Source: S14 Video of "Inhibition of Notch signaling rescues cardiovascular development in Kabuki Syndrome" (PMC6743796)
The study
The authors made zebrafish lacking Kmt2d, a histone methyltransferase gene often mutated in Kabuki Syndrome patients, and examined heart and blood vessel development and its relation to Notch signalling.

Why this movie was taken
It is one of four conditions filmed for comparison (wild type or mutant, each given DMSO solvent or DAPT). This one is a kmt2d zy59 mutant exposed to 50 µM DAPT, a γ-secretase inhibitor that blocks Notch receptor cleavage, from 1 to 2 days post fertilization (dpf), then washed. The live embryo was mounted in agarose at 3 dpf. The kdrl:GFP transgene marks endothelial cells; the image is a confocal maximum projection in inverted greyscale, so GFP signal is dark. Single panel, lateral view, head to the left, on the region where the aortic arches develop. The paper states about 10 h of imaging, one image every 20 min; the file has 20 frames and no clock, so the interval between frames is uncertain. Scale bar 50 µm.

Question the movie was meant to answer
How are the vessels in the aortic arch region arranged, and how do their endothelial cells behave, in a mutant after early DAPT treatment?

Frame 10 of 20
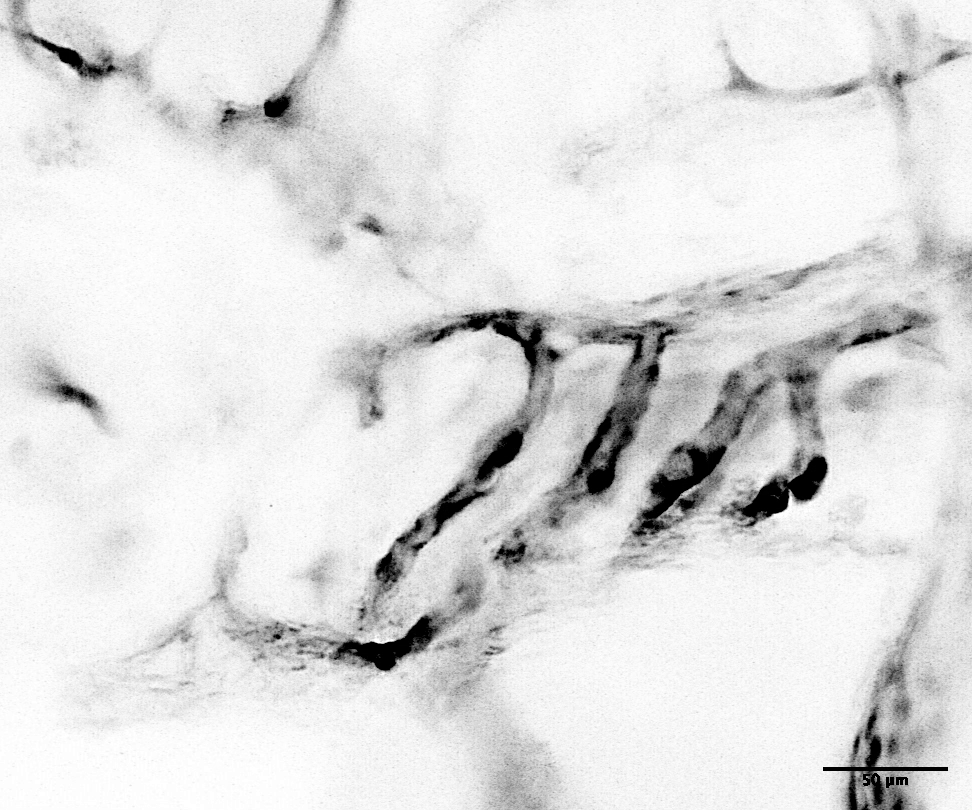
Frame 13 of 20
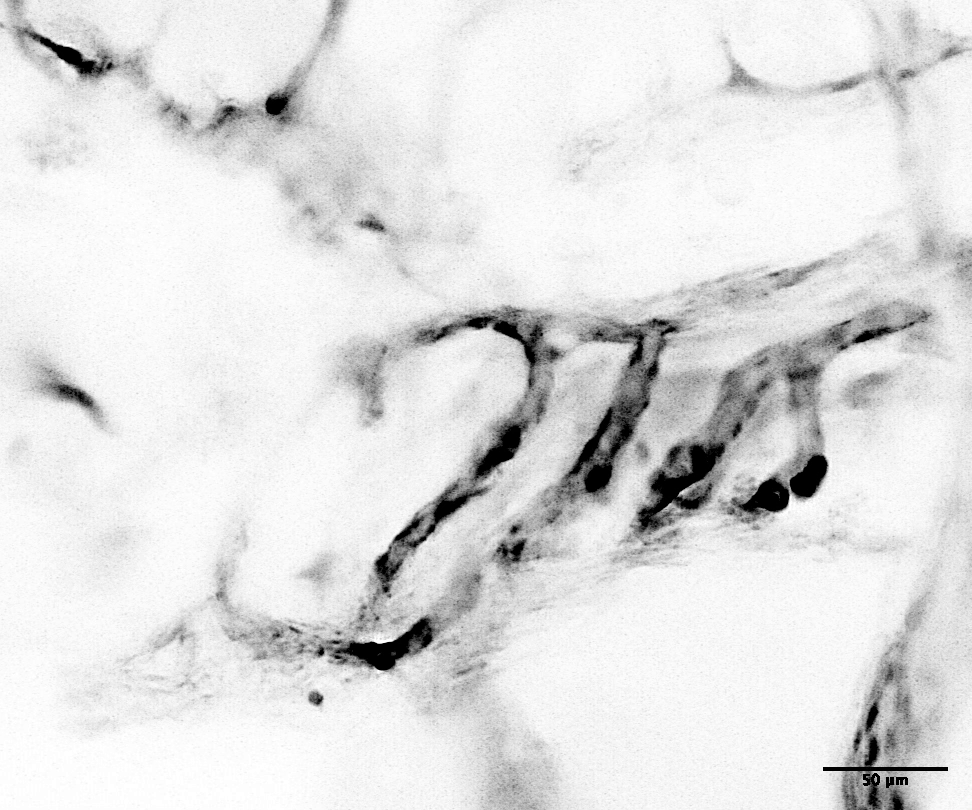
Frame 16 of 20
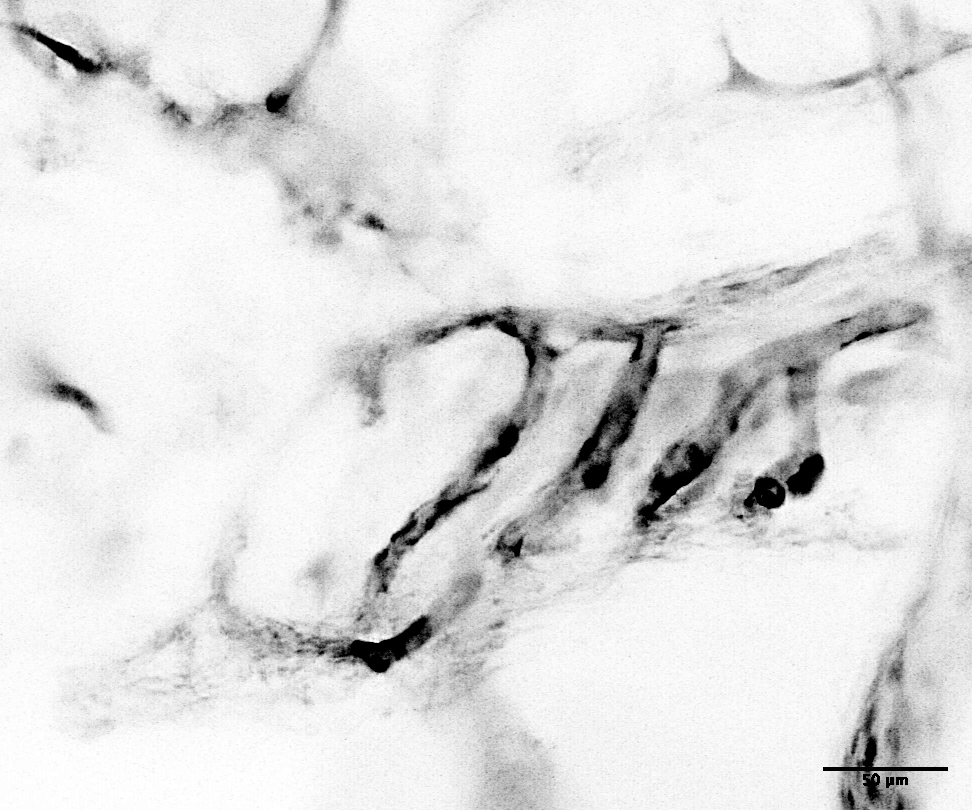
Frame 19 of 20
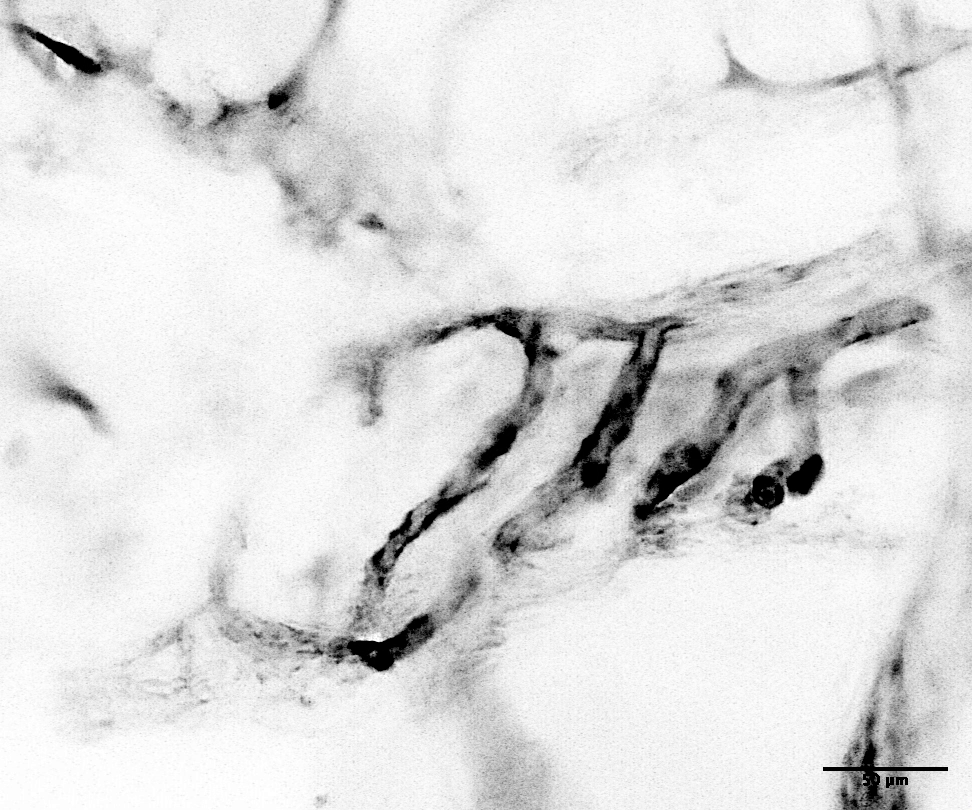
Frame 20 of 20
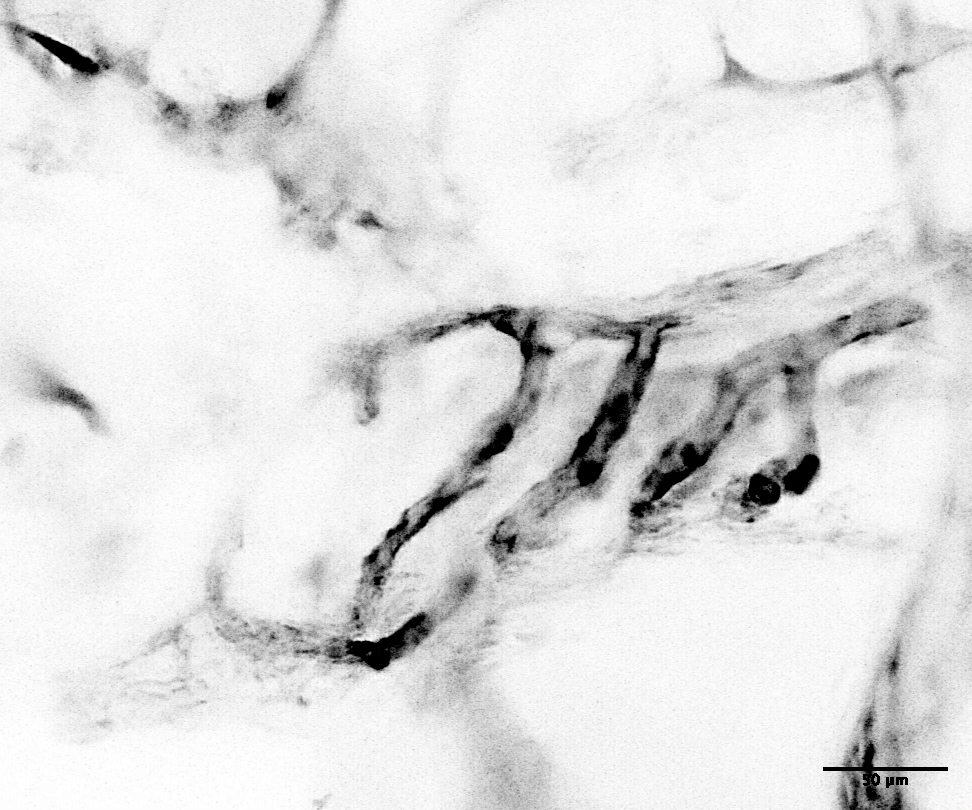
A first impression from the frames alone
A tapering endothelial cell leaves its neighbour, rounds up and becomes a ring with a subdivided pale centre. Seen: the tapering end draws in, contact with the compact neighbour is lost, and a pale centre appears at about frame 11, is ring-like by frame 16, is crossed by strands at 19 and is less distinct at 20. Faint spots lie where the taper was. No division follows, so simple mitotic rounding is unlikely. Inference: it may be a large vacuole, a local lumen closed off from the arch, a cell curled round a space, or a degenerating cell that has lost its contacts. Each implies a different fate for the posterior arch cells. Retraction before hollowing would be an unusual order for lumen formation, in which cells normally keep junctions.

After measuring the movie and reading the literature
Gill-artery cell rounds up around pale centre
In one mutant fish, one bright tapered structure at the tip of the last gill artery pulled in its tip and became rounder with a pale centre, but the images cannot show whether it is a single cell, a small vessel bud seen end-on, a vessel being removed or a dying cell.

The deciding tests (z-slices, junction and nuclear markers, death marker, angiography) cannot be run on a clipped maximum projection, so the cause stays open. What follows is one event in one structure in one embryo.

The ventral tip of the last arch (AA6 in the paper) carries two very bright GFP-positive bodies. The head-side one changes. Its outline rounds, from eccentricity 0.85 at frame 5 to about 0.55 at frames 17-20, and a pale interior grows: 0-8 pale pixels in frames 1-4, 39-56 in frames 17-20, against 0-3 in the neighbour in 20 of 20 frames. Drift and display changes would not single out one body. But the body without its taper is already fairly round at frames 9-10 and fluctuates, so much of the rounding is loss of the taper, and a fixed search for an enclosed hole found the ring in only 3 of 7 sampled frames.

Two parts of the first account need correction. The pale centre appears at frame 5, vanishes and persists from frame 9, before the gap widens at frame 12, so 'retraction before hollowing' is not supported. And the bright bodies part, join and part again, while dimmer GFP still links them, so detachment is not shown. With 69-91% of the object clipped, even a single cell is an assumption.

A small vessel bud remodelling and seen end-on is my leading reading, at about 40%. It rests on one of five other movies: wild-type DMSO S11 has dark tube ends with changing pale centres. It also rests on published 3 dpf gill sprouts that reorient and loop. Against it, S11 is neither mutant nor treated, its tubes are plainly continuous, and the withdrawn taper suggests retraction. A regressing segment keeping its lumen is the main rival; degeneration lacks clear blebbing, mitosis lacks daughters, and projection under clipping remains possible.

No other opened movie, 0 of 5, showed the sequence in sampled frames, and nothing here ties it to kmt2d or DAPT. Fig 9H is this movie's final time point and shows the pair unmarked; the passages read do not discuss it. What is left as new is a single unexplained instance, of low interest until the z-stack is examined.

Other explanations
(1) Regressing segment with a trapped or transcellular lumen, 25%. For: taper lost, gap widens; kmt2d arches are reported to become vestigial; lumen kept in the last bridging cell is type II pruning. Against: by frame 20 it has neither disappeared nor joined the neighbour.
(2) Degenerating or vacuolating cell, 13%. For: rounding, mottled interior, small dark spot where the taper lay in frames 16-20. Against: area roughly steady, no clear blebbing or apoptotic bodies as scored in a check. Death marker: cannot be run.
(3) Mitotic rounding or arrest, 7%. For: chromatin can appear as a zone of reduced cytoplasmic signal in dividing zebrafish endothelial cells; more pH3 reported after DAPT in mutants, but at 5 dpf. Against: pale area precedes rounding; no daughters in frames 11-20 (interval uncertain; about 3 h if 20 min).
(4) Projection of overlapping cells, or GFP redistribution or dimming under clipping, 15%. For: maximum projection, 69-91% clipped. Against: neighbour's interior unchanged in 20 of 20 frames, and outline changes too.

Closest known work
Nearest: PMC12517346 (opened, passages): 3 dpf branchial artery sprouts reorient and form small vascular loops; same region and stage, normal development. Left as new: only one unexplained instance of rounding with a pale centre in a DAPT-treated kmt2d mutant AA6.
PMC4401649 (opened, passages): pruning cells withdraw and can keep a lumen as unicellular tubes; different vessel (subintestinal vein), with junction markers.
PMC4610218 (opened, passages): mitotic rounding, lumen collapse; those cells divide.
PMC6031709 (opened, passages): endothelial apoptosis in brain vessel pruning; blebbing and apoptotic bodies, not clearly seen here.
PMC4401640, PMC3795766 (search results only): regression by cell rearrangement.
PMC6743796 (source, opened): event visible at its end in Fig 9H, not described in passages read.

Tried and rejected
A check: opening before hole filling removed the hole and found no pale centre; replaced by hole-filled masks with the neighbour as control. A check: enclosed-hole census found the main-movie ring in 3 of 7 sampled frames, so its zeros elsewhere are weak evidence and its hits in S10-S14 include unrelated vessel gaps. Drift and global display change as sole causes rejected. Fluorescence loss not testable because of clipping. No frame-by-frame tracking of every bright body in the other movies was done.

